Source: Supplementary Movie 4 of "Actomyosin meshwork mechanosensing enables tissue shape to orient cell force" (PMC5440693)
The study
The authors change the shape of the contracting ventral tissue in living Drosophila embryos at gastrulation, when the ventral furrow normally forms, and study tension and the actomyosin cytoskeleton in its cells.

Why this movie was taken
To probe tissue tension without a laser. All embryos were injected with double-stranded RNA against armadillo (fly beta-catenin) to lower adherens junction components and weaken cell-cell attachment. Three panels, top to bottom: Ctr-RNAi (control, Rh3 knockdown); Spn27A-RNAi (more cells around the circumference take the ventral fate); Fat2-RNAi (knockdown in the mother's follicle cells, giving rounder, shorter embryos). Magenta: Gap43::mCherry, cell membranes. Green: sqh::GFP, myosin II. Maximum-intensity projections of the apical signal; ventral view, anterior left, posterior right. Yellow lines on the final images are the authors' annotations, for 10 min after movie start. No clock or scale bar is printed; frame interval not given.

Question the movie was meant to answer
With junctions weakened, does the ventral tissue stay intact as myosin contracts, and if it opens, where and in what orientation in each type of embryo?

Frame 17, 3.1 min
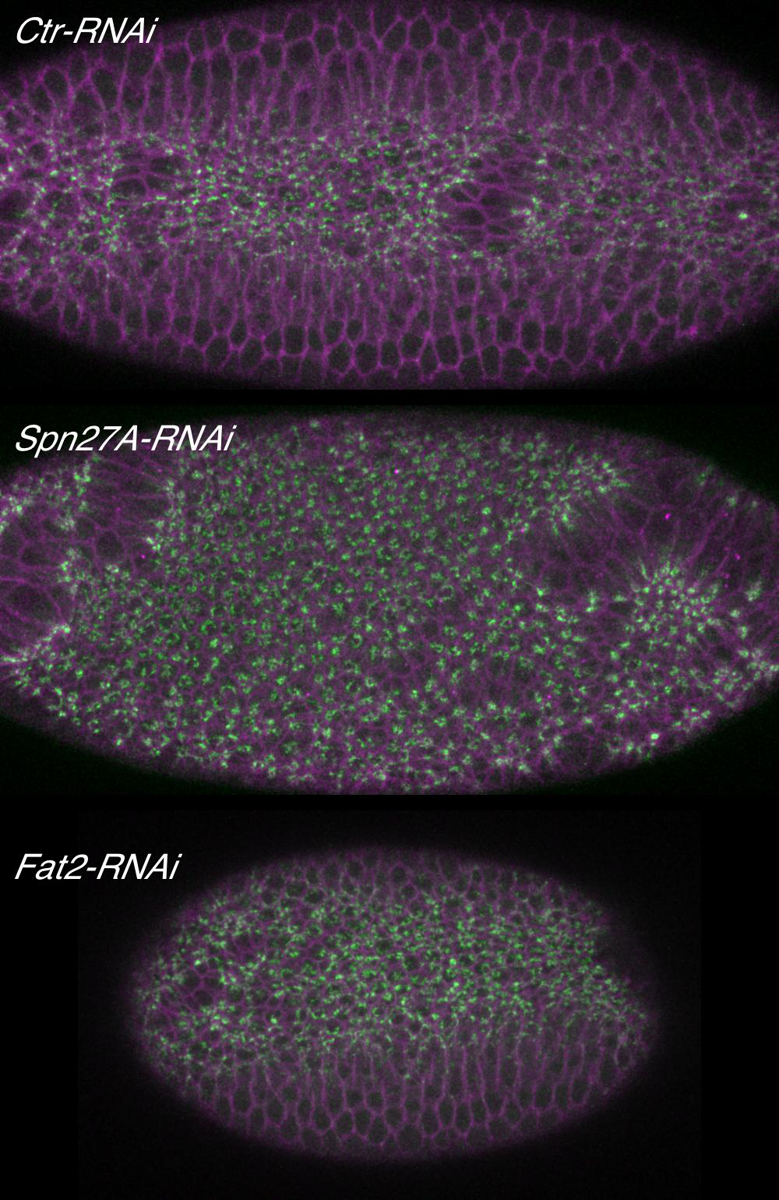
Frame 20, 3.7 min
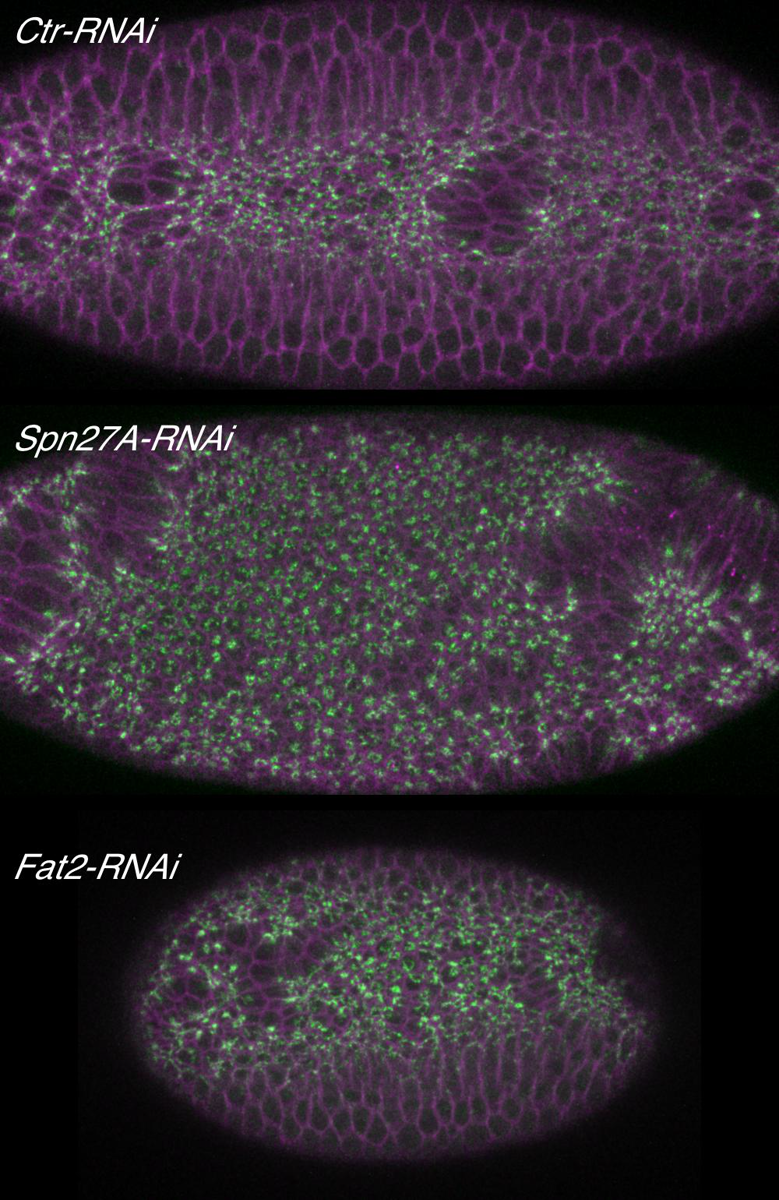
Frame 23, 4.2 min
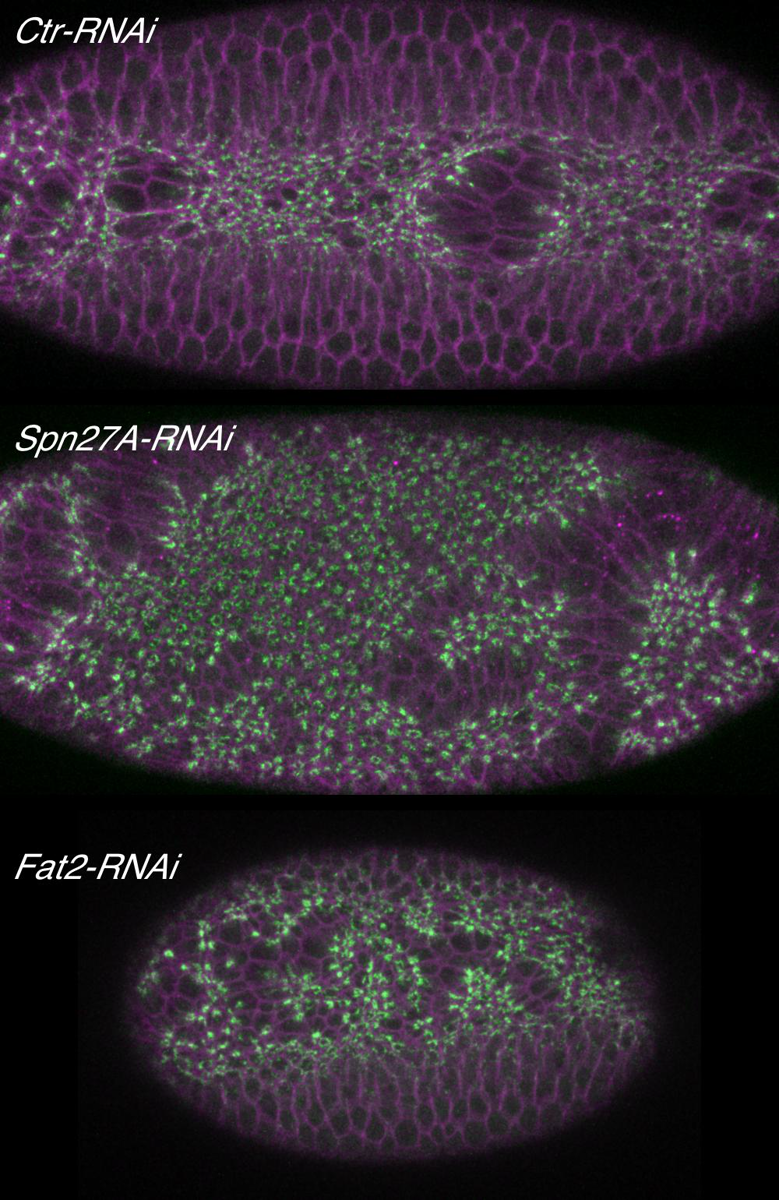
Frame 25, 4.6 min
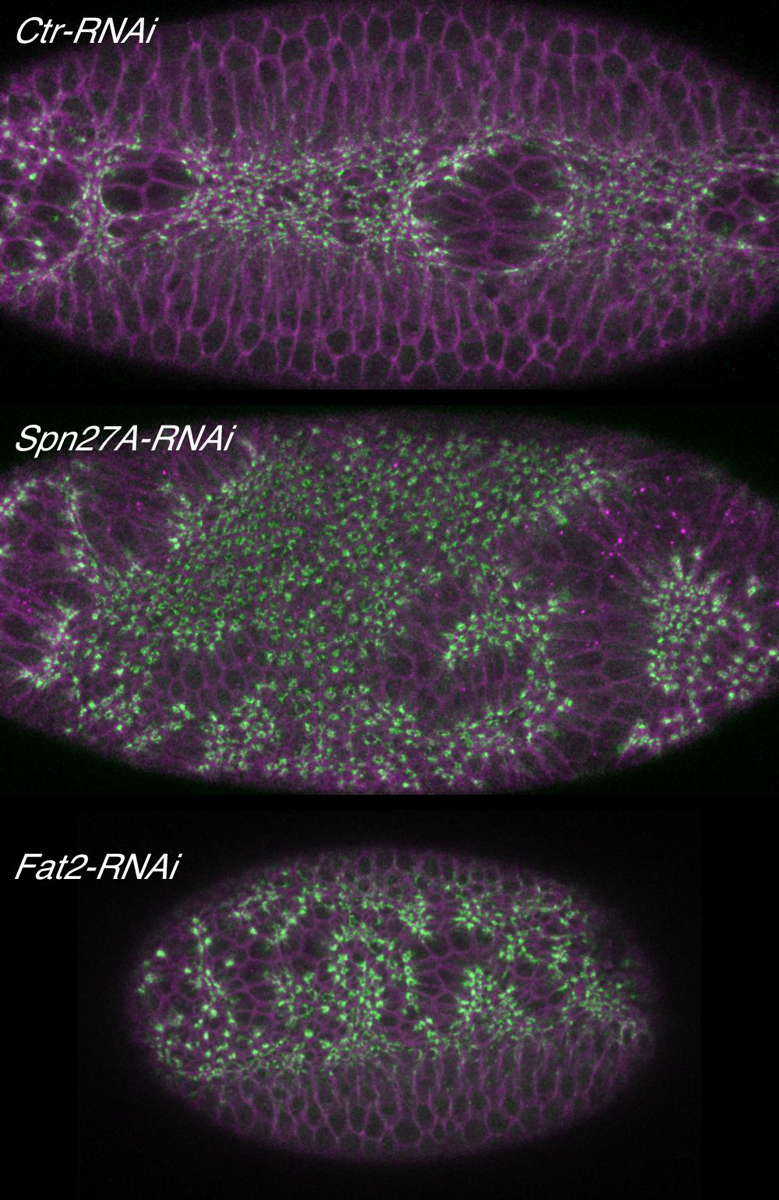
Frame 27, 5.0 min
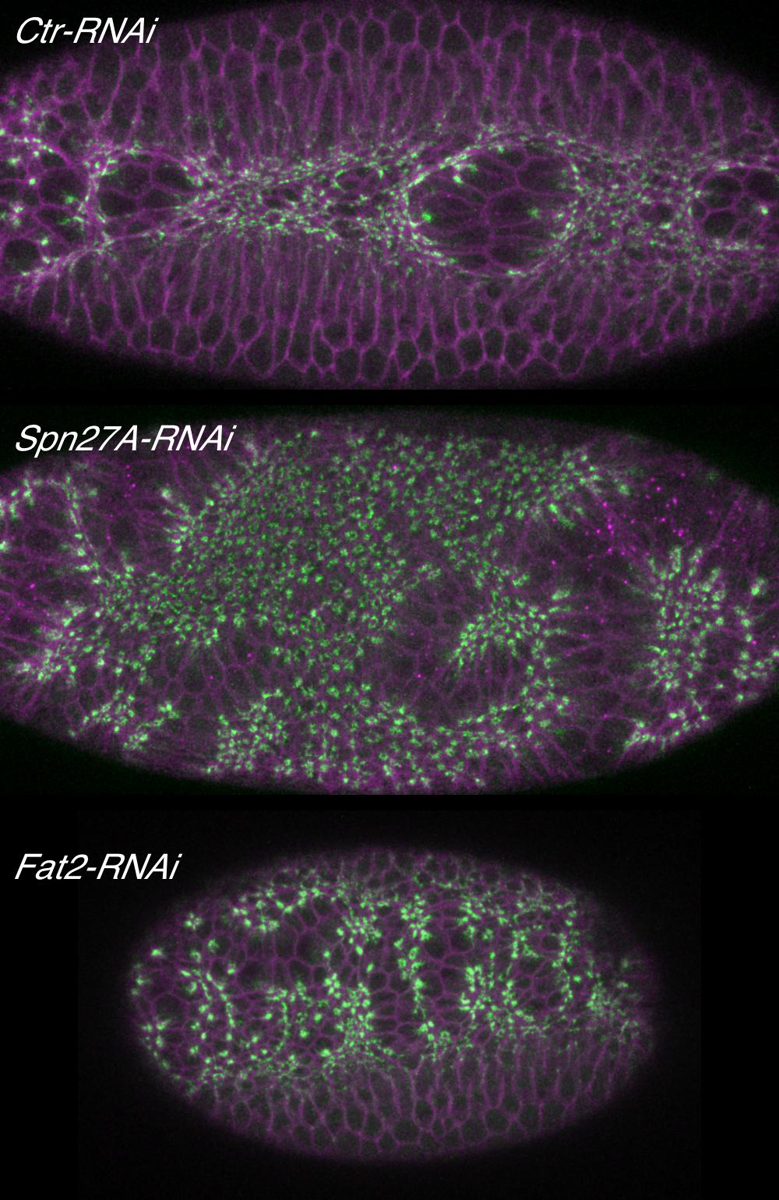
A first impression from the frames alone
Ventral cells appear to sort into two states: compact and myosin-rich, or broad and myosin-poor. Seen: early bands have fairly graded myosin; later, neighbouring apices are mostly either bright and compact or broad and nearly without apical myosin, with few intermediates in Fat2-RNAi. Membrane outlines remain between them. Inference: small initial differences may be amplified, with stretched cells losing apical myosin and constricting cells keeping it, a mechanical winner-and-loser process. Alternatively, losers start with lower contractility, their myosin is diluted over a larger apex, or it lies outside the projection.

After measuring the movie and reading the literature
Wide dark cells may be torn cells' flanks
In three fly embryos with weakened cell adhesion, wide outlines that look emptied of contractile myosin usually have bright myosin at one end, so many may be the exposed flanks of torn cells rather than a separate class of losing cells, but a flat projection cannot prove which cell owns that myosin.

The test that would decide this case could not be run. A flat projection does not show whether the bright myosin at the edge of a wide outline belongs to that outline or to a constricted neighbour. What follows is the best reading within that limit, from one embryo per genotype.

As the ventral tissue contracts with weakened adhesion, dark openings grow between clusters of bright myosin, and membrane outlines persist inside them. The contrast is real in 3 of 3 embryos. A clean division into two kinds of cell is less secure. In the Fat2 embryo myosin density becomes two-peaked late, but 47 of 201 tracked cells remain intermediate, and tracking fails progressively after frame 25.

The control opening suggests torn cells. Two rows of outlines meet at a central seam and taper outward. Ten of 14 reach the rim at frames 24 and 28, and 9 and 10 include bright myosin; three in each frame do neither and look over-split. A finer segmentation gives lower fractions, down to 18 of 30. In the Fat2 embryo 61 of 61 wide outlines at frame 29 and 67 of 69 at frame 33 carry a bright cap, more than shifted images give. Spn27A agrees less well: 50 of 79 at frame 28, below chance, then 68 of 100 and 70 of 97, above it. Caps are one-sided beyond chance, but a stretched loser beside a cluster would look the same. Cap area in Fat2 does not exceed chance.

The winner-loser account is not supported, though not excluded. Early myosin density does not predict which Fat2 cells become wide (AUC 0.47-0.51 at frames 5-9); slightly larger starting area does, weakly (0.62-0.67). Stretching came before loss of total myosin in 6 of 9 scorable cells, without significance. Forward and backward tracking disagree on whether wide cells lose myosin. Tissue myosin holds through frame 29, then falls at frame 33. Spot counts would also fit two populations.

I put retraction of torn meshworks at about 65%. The source paper reports tearing and separation of the myosin meshwork, and measures tear angles and constricting cells between tears. The nearest paper opened, a 2019 review, already describes meshworks tearing from one side of a junction when junction proteins are low. What remains new is descriptive. The frozen annotated frames also imply about 26-33 s per frame, slower than the supplied clock.

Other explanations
1. Winner-loser amplification, stretched cells losing apical myosin (about 12%). Against: early myosin density does not predict wide fate (AUC 0.51, 0.51, 0.47 at frames 5, 7, 9; null sd 0.05; 62 wide, 73 compact by frame 25), drifting to 0.41-0.42 at frames 11-13 as areas diverge. For: initial area does predict weakly (AUC 0.62-0.67 at frames 5-9), as does total myosin in the opposite direction to a weak-loser model (0.61-0.65); forward-tracked myosin falls. Order untested in effect: 6 of 9 scorable cells stretch before total loss, 1 tie, 2 reverse, P=0.29, while density loss and stretch share a median onset, frame 19.
2. Stretching with dilution, total kept (about 12%). For: backward-tracked total does not fall; density falls 20 to 17 only. Against: myosin is concentrated in an edge cap, unless that cap is a neighbour's.
3. Low-contractility or differently fated cells (about 6%). Against: future wide and compact Fat2 cells have similar density at frames 5-13. No fate marker; Spn27A and Ctr not tracked.
4. Projection, focus or segmentation artefact for the whole visual pattern (about 5%). Against: stable Fat2 background, growing openings in all three embryos. Segmentation does distort late statistics.

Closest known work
Nearest opened: PMC7054018 (Martin 2019 review, passages). Same: low junction protein makes actomyosin tear from one side of a junction, pulling a membrane tether from the unattached cell; medioapical networks contract away from each other. Different: tethers, not whole wide outlines; wild-type-shaped embryos. Left as new: only per-outline description in differently shaped embryos (cap counts, seam), not a new mechanism.
PMC5440693 (source, opened): same tears; no myosin measured per outline.
PMC8284804 (opened in passages): constricted chains around unconstricted or expanded cells, from tensile feedback and optogenetic weakening; junctions not depleted.
PMC8896829 (title and abstract only): tissue-level mechanical bistability, not two cell states.
Sawyer 2009 and Martin 2010 are cited by the review and were not opened. A remembered 2021 report on mechanical competition in mesoderm was not found, a lead only.

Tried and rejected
First optical flow timed out, replaced. Forward tracks after frame 25 not trusted: collapsed labels, drifting label-based background. Backward tracking kept 34 wide of 127 outlines, with visibly poor tracks. Fine Ctr segmentation over-split outlines; its capped counts were 32/37, 19/25, 17/23, 18/30, 21/29, 26/38 at frames 18-28, and the coarser one gave 9/14 and 10/14. Spot counting inconclusive because clustered spots merge. A missing null for one-sidedness was added; it passed, but does not separate the flank and loser readings. A coarser Spn27A setting, which gave more outlines rather than fewer, left 33/147 and 28/149 uncapped. Ctr and Spn27A were not cell-tracked.

